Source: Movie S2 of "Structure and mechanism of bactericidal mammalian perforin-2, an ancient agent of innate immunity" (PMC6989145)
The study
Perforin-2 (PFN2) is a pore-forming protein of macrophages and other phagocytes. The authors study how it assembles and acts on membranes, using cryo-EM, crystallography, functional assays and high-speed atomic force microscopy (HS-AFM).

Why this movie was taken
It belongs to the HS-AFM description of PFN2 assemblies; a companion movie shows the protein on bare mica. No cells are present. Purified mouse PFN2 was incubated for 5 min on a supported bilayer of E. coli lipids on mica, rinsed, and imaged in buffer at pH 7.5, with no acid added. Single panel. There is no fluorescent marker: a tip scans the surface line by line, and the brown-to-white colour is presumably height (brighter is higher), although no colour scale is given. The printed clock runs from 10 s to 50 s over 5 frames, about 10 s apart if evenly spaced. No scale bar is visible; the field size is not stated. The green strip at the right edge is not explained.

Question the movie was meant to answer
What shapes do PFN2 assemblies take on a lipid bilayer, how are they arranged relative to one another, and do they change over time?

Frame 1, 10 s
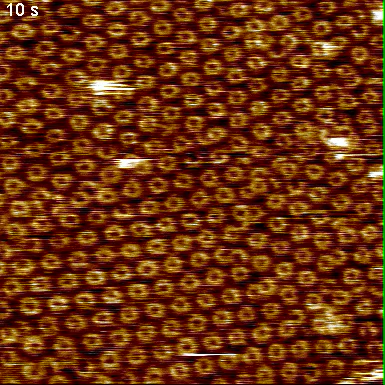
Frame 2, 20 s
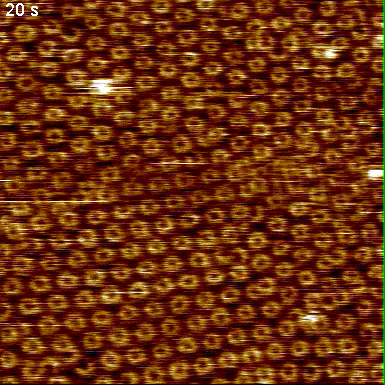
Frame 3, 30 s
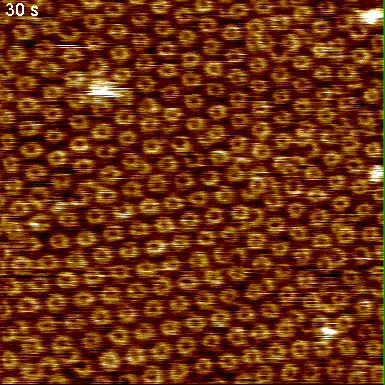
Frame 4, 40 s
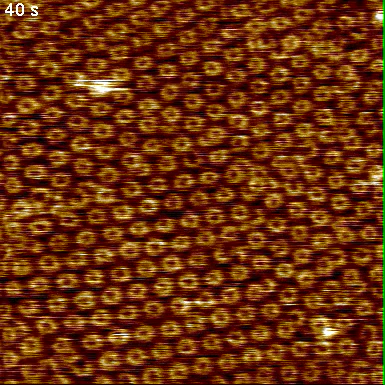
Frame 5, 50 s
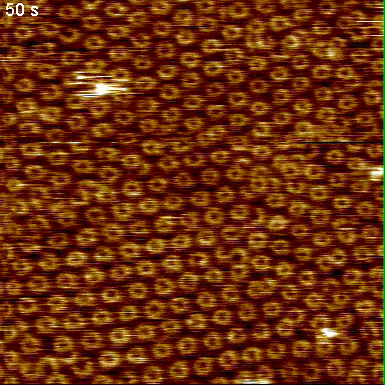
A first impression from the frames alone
Recurrent paired or elongated outlines at one border site, possibly joined arcs or interlocked partial rings. Seen: a site right of centre has extra rim material beside a ring-shaped outline in several scans. At 40 s it reads as one wide oval, clearly wider than nearby rings, and at 50 s as a crowded double outline. Just above it, at 30 s, an arc-like rim borders an unusually wide low area that is not clearly a normal ring in the other scans. Random line noise should not return to the same place. Inference: these may be arcs that met before closing, two arcs sharing one enlarged lumen, or a ring overlapping an arc. If so, domain borders could be where incomplete perforin-2 gathers, either because irregular shapes disrupt the packing or because late assembly stalls there. The different appearances may be tracking noise on one fixed structure, so remodelling is not established.

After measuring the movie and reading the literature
Partial rings crowd perforin-2 lattice seams
Averaging five scans shows that the odd outline is a fixed ring with short arcs pressed against it, and that 19 of 28 poorly formed outlines in this one field lie near seams between patches of perforin-2 rings, as the paper already says for arcs.

Perforin-2 rings cover this bilayer as a near-crystalline sheet. The first reader saw a crowded outline right of centre and asked whether it was partial rings joined together. Two things cannot be tested here: whether touching rims are bonded, and their true height. Single scans are streaked, so I registered and averaged all five.

The structure is real and fixed. Independent subsets of scans agree at 0.83, like the rest of the field. It is a ring with two short arcs above it, and the gap between arc and ring is in 5 of 5 scans, so it is not one large oval. A fixed non-ring shape beats any single ring in 4 of 5 scans, failing in the streaked one. No remodelling is shown.

Five other sites, chosen by eye, are clearer. Each holds two outlines 10 to 15 pixels apart where the lattice spacing is 24.7, and each beats a single ring in 5 of 5 scans; none of 25 clean rings does. Joined or interlocked partial rings are the likely reading. A ring overlapping an arc is the main rival.

The sheet has three patches of different orientation. Of 28 poorly formed outlines, 19 lie within 20 pixels of a seam, against 33 of 134 good rings; about 8 would be expected if the same clustered pattern were placed at random (p=0.0015). This is one field, and seams drawn from good rings bias the count upward. Nine of 28 lie away from seams, including the reader's own site, some 1.4 spacings off, and one of the five close sites is far from any seam. Seams are favoured, not exclusive.

Similar outlines appear by eye in the three other movies: one fault in S4 before acid, one pair on mica in S1 where two near-complete rings open and meet, and arcs touching rings in S3 after the sweep. The seam link could be measured only in S2.

The main point is already printed: the authors say arcs occur only on borders between hexagonal patches, and Fig. 3B shows apparently this field. Fig. 5 and fig. S1 show no description of joined pairs. Interlocked arcs are known for suilysin pores. What remains is modest: probable joined arcs of perforin-2 before insertion, at neutral pH. Whether seams collect arcs or arcs create seams is untested.

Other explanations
1. Line noise or tracking error: about 0.03 as the source of the structure. Subsets agree at 0.83. Scan-to-scan differences probably are noise.
2. Double tip: about 0.02; neighbouring rings are single.
3. Two ordinary complete rings at normal spacing: about 0.03; spacings 10-15 px v 24.7, and no single ring fits as well in 5 of 5 scans.
4. Ring partly overlapping, stacked on or tilted against another: about 0.2 for the close pairs. Height is uncalibrated, and the bright shared wall at (212,136) would fit.
5. One enlarged shared lumen at site A: about 0.05; a rim crosses it and the dip is in 5 of 5 scans. Not excluded elsewhere.
6. Averaging of a mobile particle in a vacancy: about 0.1 for site A, less for the five sites that persist in 5 of 5 scans.
7. Assembly stalled at borders by monomer depletion: possible, untested.

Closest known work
Nearest: PMC6989145 (source, opened) states arcs at patch borders. PMC4381977 (suilysin, opened) reports 'interlocked arcs', one or both ends contacting another arc or ring, stable for at least 50 min; same geometry, different protein, pore state, no lattice border. Left as new: probable joined pre-pore pairs of perforin-2 at neutral pH on a bilayer.
PMC9418332 (opened): perforin-2 HS-AFM, hexagonal, >90% complete rings; no joined arcs in passages returned.
PMC9713709 (opened): membrane pre-pores of varying completeness, trapped arcs; no lattice borders in passages returned.
PMC6753088 (opened): MPEG1 hexagonal lattice by AFM; no joined arcs in passages returned.
PMC4841516 (opened): listeriolysin O arcs at membrane defect edges, a different border.

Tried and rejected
Wide oval or shared lumen at site A: rejected. Remodelling at 30-50 s: not supported; frame correlations 0.47-0.80 at site A v 0.59-0.81 at an ordinary ring, the low ones involving streaked scan 2. Two-domain picture: three orientations. 'Arcs only at borders': not borne out by my score, 9 of 28 poor outlines are off border, though the score is not an arc detector. Local misorientation above 12 degrees: 67% of poor v 28% of good outlines, but site A (9 degrees) and the off-border site (4 degrees) fail it. The label-shuffle test ignored clustering and is replaced by the shift null. Automatic pair-finding gave many fragments, so no total of pairs is claimed; the five close sites were chosen by eye. Script failures: checks. S4 after frame 10: alignment kept 2 frames, not used. Searches for seams in pore-protein lattices and interlocked pre-pores gave nothing closer.

